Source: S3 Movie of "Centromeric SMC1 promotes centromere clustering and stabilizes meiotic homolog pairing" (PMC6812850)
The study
The authors examine how homologous chromosomes pair and stay paired in early meiosis in the Drosophila ovary, comparing wild type with a meiotic mutant, Mcm5 A7. They use fixed and live imaging of the germarium, the region of the ovary where germline cysts form and enter meiosis.

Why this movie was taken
It is the wild-type recording of centromeres in an 8-cell cyst, the stage of the last mitotic division before meiosis; a matching movie shows the mutant. Ovarioles from adult females were dissected and filmed live in oil at about 25 °C on a spinning-disc confocal with a 100x objective. Magenta is CID::RFP, which marks centromeres. Green is Par-1::GFP, driven in the germline by nanos, which marks the fusome; the authors use it to identify cyst stage and as a reference for correcting tissue movement. Images are projections of Z-stacks (12 slices, 0.5 µm apart), one every 10 s, for about 8 min; the printed clock is min:s, 00:00 to 08:10. One panel; no scale bar. Neighbouring cells and cysts may also be in view.

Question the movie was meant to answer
Do centromeres move within the nuclei of a wild-type 8-cell cyst, and if so, how and how far?

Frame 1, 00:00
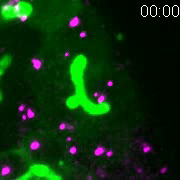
An early germline cyst is being filmed in the germarium: sister cells that divided incompletely and still share cytoplasm through ring canals. The fusome, a membrane and cytoskeletal organelle marked here by Par-1, threads through those canals and branches with each division. The central cyst's fusome already forks into thick connected arms, as expected of an 8-cell cyst, though the projection cannot show every branch. Separate fusome pieces at the edges probably belong to neighbouring cysts.

CID, the centromeric histone H3, marks where each chromosome builds its kinetochore. A diploid nucleus has eight chromosomes, so up to eight foci if all centromeres lie apart. Around the fusome I see only small groups of one to three foci of unequal size, so some centromeres are probably already paired or clustered, although overlap in depth and dim foci also lower the count. They are scattered foci rather than metaphase plates, which suggests interphase nuclei. No envelope is labelled, so assigning foci to nuclei is inferred.

In other work, microtubules and dynein, coupled through SUN–KASH bridges across the nuclear envelope, move centromeres and rotate nuclei at this stage, helping homologues meet. One frame cannot show motion; the coming minutes will test whether foci travel relative to the fusome and each other.

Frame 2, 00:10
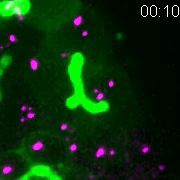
Centromeres are already moving within 10 s, and not as one block. The fusome's fork stays put while its long arm leans slightly, yet the pair of foci beyond that arm's tip shifts one way and the large focus on the arm's other side shifts the opposite way. Beside the curved arm, two foci move away from the fusome while their neighbour barely follows. Stage drift would carry everything together, so nuclei or their chromosomes are probably being moved individually. Two time points cannot separate directed, dynein-driven motion from random jiggling.

In the cluster off the short arm, three foci now read as four, because the largest has resolved into two. Either associated centromeres have loosened, or a small turn of the nucleus has exposed foci that overlapped in depth; I favour caution. A focus newly visible near the neighbouring cyst, and the dimming of one by the fusome tip, probably reflect movement in depth, since CID would hardly be loaded or lost this quickly.

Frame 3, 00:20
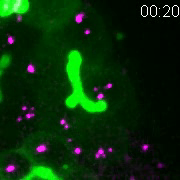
Centromeres keep moving, and neighbours move differently. Beyond the tip of the fusome's long arm, the pair shifts outward together, while the large focus beside that arm continues away from it and toward the fork's level, rounding up. Below the fork, one focus and its now brighter partner approach the fusome as foci farther out move away. The fork barely moves and the long arm leans slightly, so simple drift cannot explain this. Paired shifts suggest that whole nuclei turn or are dragged, probably through their microtubule attachments, though 10 s steps cannot exclude random motion.

Some foci also rearrange within groups. Beside the curved arm, the outer focus moves back inward while the one nearest the fusome stays put, so motion there is not steadily outward. A large focus farther below the fork now reads as three, and the largest in the four-focus cluster is becoming two-lobed. These large foci probably hold several centromeres, but loosening and rotation in depth remain indistinguishable.

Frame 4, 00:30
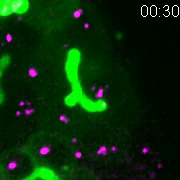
Whole groups of centromeres are now being carried together, which fits nuclei turning or being dragged better than each centromere jiggling alone. The four-focus cluster off the short arm keeps its layout while shifting toward the long-arm end; it lies across a clear step into dimmer Par-1-positive cytoplasm, so it probably belongs to the neighbouring cyst. In the central cyst, the large focus beside the long arm continues the opposite way, toward the fork's level. The pair beyond the arm tip moves outward again, much farther than the fusome tip does. Persistence over two intervals hints at directed, probably microtubule-driven movement, though the run is still short.

Centromeres also draw closer within groups. Beside the curved arm, the bright outer focus appears to have swung in against its neighbour, making one elongated signal, with a faint focus remaining outside. The pair below the fork closes up as one member dims, and the focus that had resolved into three is compact again. Such quick reversal argues against lasting separation there; brief association or rotation in depth could explain it, so it does not establish pairing.

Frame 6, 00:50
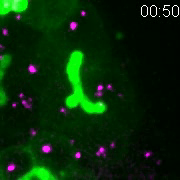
Beyond the long arm's tip, the nucleus now appears to rotate. The larger centromere focus moves toward the fusome while its smaller partner moves away, so the pair swings by roughly a right angle in 20 s, faster in the second half. Their separation dips and recovers, and their midpoint hardly moves, which fits chromosomes turning with their nucleus, although two foci cannot exclude independent movement. Random jiggling would seldom turn them so far; dynein pulling on the envelope is the probable driver, but it is not tested here.

Movement elsewhere differs. The cluster off the short arm continues toward the long-arm end, with its largest focus opening into two or three. The large focus beside the long arm has reversed and moves that way too. The dimming focus below the fork jumps toward the fusome, then stalls. Beside the curved arm, the joined centromeres separate again and an outer focus appears, so their contact was brief or only overlap in depth.

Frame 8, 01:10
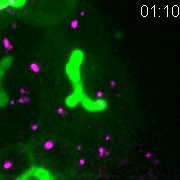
Below the fork, a pair of centromeres travels away from the fusome in both 10 s steps, opposite to the fusome's own small shift, so drift cannot be carrying it. Meanwhile, the outer focus of the neighbouring triplet swings the other way around that nearly stationary group. Diffuse Par-1 leaves a faint darker disc, probably a nucleus, around the triplet, and the pair lies beyond its edge, so two independently moving nuclei are likelier than one rotating nucleus. The pair has been drifting outward for most of the past minute, whereas the single focus nearer the short arm, which had approached the fusome, stays where it stopped.

Beyond the long arm, the pair holds nearly the same orientation, so the rapid swing has paused: movement looks intermittent, as it would if motor pulling probably engages and releases.

Beside the curved arm, the outer centromere moves away from the inner ones. Those inner foci first stretch apart, then only one remains clear. It is no brighter, so overlap in depth or concealment by the fusome is likelier than fusion. Off the short arm, the neighbouring cyst's cluster flattens into a row while moving somewhat farther than the fusome.

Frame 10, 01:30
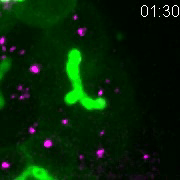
Rotation appears to resume beyond the long arm. The small centromere focus passes to the opposite side of its larger partner's axis, and the pair turns about 60° in 20 s, faster in the first half. Their midpoint also moves toward the fusome tip, but the faint darker disc in the diffuse Par-1 signal around them, probably the nucleus, stays in place. That favours chromosomes turning within or with a stationary nucleus, about an axis away from the pair, over the nucleus being dragged. The larger focus becomes lobed, suggesting that it contains more than one centromere.

Below the fork, the focus nearest the short arm travels outward in both steps, against the fusome's slight shift. The pair farther out also continues away while the neighbouring triplet's outer focus moves inward. Persistence favours pulling over pure jiggling, probably by microtubule motors. Large foci beside the long arm and farther out barely move, so motion is local.

Near the neighbouring fusome piece, a compact cluster spreads into about five foci. In so short a time, rotation revealing centromeres stacked in depth is as likely as unclustering.

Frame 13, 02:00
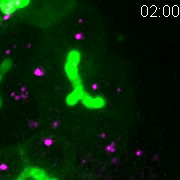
Centromere movement comes in bursts, and turning can reverse. Beyond the long arm, the small focus swings back across its partner's axis by about 30° over the first 20 s, then nearly stops; the midpoint's advance toward the fusome is mostly over after 10 s. That nucleus therefore seems to rock rather than rotate steadily, which weakens the case for sustained pulling in one direction.

Beside the curved arm, the inner centromere jumps toward the fork in the first 10 s, then nearly halts, while the outer one hardly moves. Rigid turning in the image plane cannot widen their gap; tilt, independent movement or separate nuclei could. The large focus beside the long arm also jumps toward the fusome, then slips partly back.

Farther below the curved arm, a large focus travels sideways, opening into lobes, while another focus comes toward it from the opposite side. The second lies outside the cytoplasm that carries diffuse germline Par-1, so it probably belongs to a somatic neighbour, and their approach has no bearing on pairing. The cluster near the neighbouring fusome piece stays spread, although only about three of its five foci remain visible.

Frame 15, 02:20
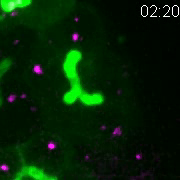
Below the curved arm, a nucleus now appears to turn. The lobed centromere cluster swings about 40° around its small neighbour in two similar steps while their separation stays almost constant, which fits chromosomes turning as one body better than independent jiggling. Their midpoint also advances toward the fusome, faster in the second step and several times farther than the curved arm, which shifts slightly the same way. Motor pulling could do this, but so could turning about a distant axis or early deformation of the cyst.

Elsewhere, the inner focus beside the curved arm and two dim foci beyond the short arm all vanish in the same 10 s step. Such widely spaced, simultaneous losses suggest that the tissue shifted slightly in depth, rather than that each nucleus turned or lost CID on its own.

In the neighbouring cyst off the short arm, five foci first draw into an arc, then read as one larger focus and a small one. This could be reclustering, but rotation or the same depth shift could restack them. Beyond the long arm, the pair rocks slightly and returns.

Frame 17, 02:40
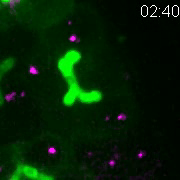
The cyst itself now deforms, carrying the nucleus below the curved arm toward the fusome. The lower border of the diffuse Par-1 cytoplasm recedes by about one and a half fusome-arm widths, nearly all of it in the first 10 s, while the lobed centromere cluster and its small partner advance with almost no turn. Tissue pressure, contraction or a shift in depth could move the border, so this inward run is not evidence for motors pulling the nucleus. Once the border settles, the cluster moves farther than its partner, rotating the pair by roughly 20°, which the border does not explain.

Beyond the long arm, the pair shifts sideways, then rocks by nearly 20°. The large focus beside that arm makes a similar first shift as the arm itself bends the same way, which also fits deformation of the cyst rather than nuclear motility.

In the neighbouring cyst off the short arm, the larger focus reopens into two, so the possible reclustering was brief or only overlap. Well below the curved arm, a bright focus appears within 10 s at or beyond the retracted border, probably entering from another depth.

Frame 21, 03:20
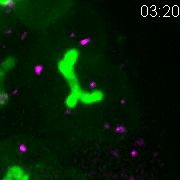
Beyond the long arm, the nucleus makes its longest one-way turn yet. The line between its small and large centromere foci turns about 50° in 40 s, mostly in two bursts separated by a near pause, while their separation stays almost constant. The large focus's side lobe swings the same way by a somewhat smaller angle, which fits chromosomes turning roughly as one body. Motors probably pull intermittently on the envelope, now with a net direction instead of the earlier rocking.

Below the curved arm, the pair moves away from a nearly stationary fusome for 30 s, then sideways. The cell's lower border barely advances meanwhile, so this movement, unlike the inward run before it, happens within the cell. The inner focus missing beside that arm reappears within 10 s and stays, supporting movement through depth rather than CID loss.

In the neighbouring lower cyst, a bright focus races away for 20 s, then nearly stops. The Par-1-rich rim of its cell shifts the same way, about three-quarters as far by the end of the interval, and that cyst's fusome about half as far. The whole cell is being displaced, so tissue movement probably explains most of the run.

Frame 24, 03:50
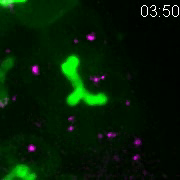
Turning nuclei probably bring several centromeres into separate view here. In the crook between the long and curved arms, one CID focus stays compact for 10 s, then opens within the next 10 s into a row of about three and moves off the curved arm. Its right-hand focus remains distinct afterwards. The row carries more signal than the single focus, so rotation in depth fits better than one pair splitting, though unclustering could contribute.

Beyond the long arm, the pair turns about 40° at nearly constant separation, fastest in the middle step and then almost stopping, again like intermittent motor pulling. Below the curved arm, the pair first barely moves, then runs sideways and away for 20 s. The cell's lower border returns outward over the same time, undoing its earlier retreat, so the outward part of the run is probably the cyst relaxing; the sideways part and the changing spacing suggest added turning or tilt.

Below the short arm, one focus moves outward and stalls before a second appears. The long arm also foreshortens, so slight tilting of the whole cyst may contribute to these depth changes.

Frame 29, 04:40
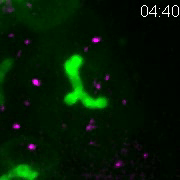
One centromere focus makes a sustained run well out from the short arm. It brightens as it enters clear view, probably by changing depth, then travels sideways away from the fusome for 40 s, while the bright focus near the lower cyst wobbles with little net movement. It lies in the dimmer Par-1-positive cytoplasm beyond the central cyst's border, so it probably belongs to the neighbouring cyst. Such a local, one-way run favours motor pulling there, although its nucleus is not outlined.

Beyond the long arm, the nucleus still rocks: its pair swings about 25° one way, mostly in the first step, then turns back about 50° in the last 20 s. The large focus beside that arm moves in two jumps separated by a stall, farther than the fusome.

In the crook, the row closes into one lobed focus by 04:10, then reopens with a growing gap. This reversal again suggests rotation or brief contact, not stable pairing. Below the curved arm, foci fade, then brighten nearer the fusome as a lobed cluster and partner, turned by roughly a right angle; if they are the same pair, its outward run has reversed.

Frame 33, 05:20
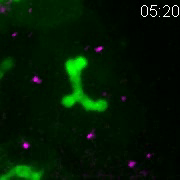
Nuclear movement remains intermittent, and it turns centromeres in depth as well as in the plane. Beyond the long arm, the pair swings about 50° in the first 10 s as its large focus drops toward the fusome tip, then nearly stops. The pair's spacing shortens and later widens, which suggests added tilt. In the crook, two foci shift together toward the long arm at 05:00, then vanish within 10 s while a fainter focus persists nearer the curved arm; rotation out of the imaged depth is likelier than CID loss.

Below the curved arm, the lobed cluster and its partner close up progressively over 40 s until one compact signal remains, moving away from the fusome. The study's close-up movie from 04:50 circles these foci as a single nucleus. This could be centromere association, but rotation could equally stack them.

Farther below, a bright focus runs sideways for 30 s at a steady pace, then stalls, while its smaller neighbour moves much less. Both lie outside the diffuse Par-1 cytoplasm, so they are probably in somatic cells and say nothing about meiotic pairing. The bright focus near the lower cyst, previously wobbling, now travels opposite to that cyst's fusome, so drift cannot explain it; motor pulling probably does.

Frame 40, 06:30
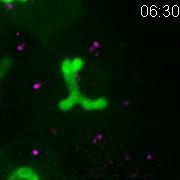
The centromeres beyond the long arm again stall, then swing. Their pair turns only about 20° in the first 50 s, then about 50° in one 10 s step and 30° in the next. The fusome tip shifts only slightly, so drift cannot explain it. However, the elongated large focus keeps almost the same axis through the big swing, so this is not a simple turn in the image plane: the nucleus may be rolling through depth, or the small centromere may move on its own. Dynein pulling remains a possible cause. The large focus then opens into two, so it holds more than one centromere.

Below the curved arm, the compact signal opens within 10 s and keeps spreading until two foci are well apart. Its earlier closing was therefore stacking in depth or brief contact, not stable pairing. In the last 10 s the brighter focus jumps toward the fusome and the gap halves.

In the crook, the focus near the curved arm fades by 06:00 as others appear against the long arm and stay there. If they share a nucleus, it has probably rolled through depth. Outside the germline, a once-bright focus dims while its neighbour hardly moves.

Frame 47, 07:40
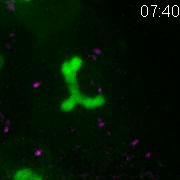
Below the curved arm, centromeres swing across their nucleus in one burst. The cluster opens into about four foci at 06:40, and its brightest foci lie much nearer the fusome; the group then slows to a near halt by 07:20 and backs away in the last 10 s, while the arm and the cell's lower border barely shift. The study's close-up movie circles these foci as one stationary nucleus, so chromosomes turning with or within it fit better than the nucleus being dragged. Another focus appears farther out by 07:20 and stays, perhaps brought into view by the same turning.

Beyond the long arm, the group settles slightly toward the arm tip over 20 s, and three foci become two. Its midpoint then nearly stops while the pair turns about 40° over 40 s, in smaller steps than the earlier bursts.

In the crook, foci leave the long arm and fade by 07:00; one appears near the curved arm only at 07:40, consistent with rolling through depth. Farther below, outside the germline cytoplasm, a focus brightens, then moves toward the central cyst for 20 s while its bright neighbour stays put. The focus beside the long arm merely wobbles, so motion remains local.

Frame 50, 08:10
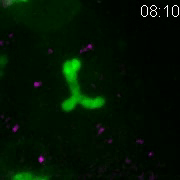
The centromeres beyond the long arm are still moving as the recording ends. Their group shifts sideways toward the arm tip in all three 10 s steps, farther than the tip, which leans the same way, but changes angle little until the last step, when it swings about 30° and opens into a row of three. Tilt could expose stacked centromeres.

Below the curved arm, the retreat continues, mostly in the first step: the pair and its outer neighbour move away together, then only creep. The lower cyst's fusome also shifts away, so tissue deformation may contribute. In the crook, the focus that appeared at 07:40 fades within 20 s, while one appears across the long arm only at 08:10, probably through depth changes.

Over eight minutes, wild-type centromeres make intermittent, often reversible movements. They range widely beyond the long arm, while the large focus beside it has moved toward the fork's level and settled. Rotating nuclei explain much of this and could bring homologues together, but cyst deformation moved some foci, and dynein's role and lasting pairing remain unshown here; without a scale bar, distances stay relative.

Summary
Germline cysts arise by incomplete division, and the fusome threads through the ring canals joining sister cells. The Par-1-marked fusome keeps its three visible arms throughout, giving a reference against which CID-marked centromeres move. Beyond the long arm, a centromere pair swings by about a right angle between 00:30 and 00:50, rocks around 02:00, turns mainly in one direction at 02:40–03:20, and shifts sideways toward the arm tip after 07:40. Its roughly constant spacing during many turns, inside a faint Par-1-free disc that hardly moves for the first four minutes, suggests chromosomes rotating with their nucleus. Below the curved arm, centromeres approach the fusome at 02:00–02:40, but the cell's own border recedes about one and a half fusome-arm widths at 02:20–02:40 and returns by 03:50, so deformation explains much of that. Later, with the border stable, they merge into one signal by 05:20, reopen by 06:30 and swing across the nucleus. Beside the curved arm, foci vanish and return, probably through depth. The large focus beside the long arm moves toward the fork's level by 04:40 before settling. In other work, dynein and microtubules drive such motion through SUN–KASH bridges; here the driver is inferred.

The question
The movie partly answers the question. Centromeres clearly move: the frames at 00:00, 00:50, 02:20 and 04:40 show the pair beyond the long arm changing angle and position while the fork shifts little. How they move is less certain. Bursts, pauses, reversals and turns at constant spacing favour rotating nuclei; dragging of whole nuclei is not shown, and no envelope is labelled. How far can only be given relatively. Between 00:00 and 04:40, that pair's large focus shifts nearly three fusome-arm widths relative to the fork, about four-fifths of the diameter of the circle the study draws around one nucleus in its close-up movie, and the large focus beside the long arm about two widths. Its average 10 s step is about a quarter of an arm width. Several foci belong to neighbouring cysts or lie outside the germline and do not bear on the answer. Projection hides motion in depth, and the CID signal falls to roughly a quarter, probably by bleaching, so late foci are harder to follow. Stable pairing is not shown.

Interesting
1. Nuclei seem to behave differently: the centromeres beyond the long arm turn repeatedly and keep wandering, while the large focus beside it takes similar steps but stays more confined. Neighbouring cells may differ in motor activity or microtubule attachment, though a compact focus hides rotation. Moderate confidence. Tracking all nuclei in 3D with an envelope marker and labelled microtubules would test it.

2. Part of the centromere movement comes from the tissue. At 02:20–03:50 the cyst's lower border retreats and returns, and around 02:40–03:20 the neighbouring lower cyst's cell is displaced with its focus. Muscle contraction, handling or a shift in depth could cause this. That the border moves is clear; the cause is a guess. A membrane marker and tracking relative to each nucleus would separate tissue motion from motor-driven motion, and depleting Klarsicht should abolish only the latter.

3. Large foci open into several and close again, as below the curved arm at 05:20–06:30, in what the study circles as one nucleus. Centromeres may touch transiently before stable pairing, but stacking in depth is at least as likely. In fixed and live wild-type 8-cell cysts, centromeres are already largely paired, with about 3.6 foci per nucleus on average in fixed tissue (PMC3868581). Low confidence. Faster, finer 3D imaging with chromosome-specific labels would distinguish the two and show whether the partners are homologues.

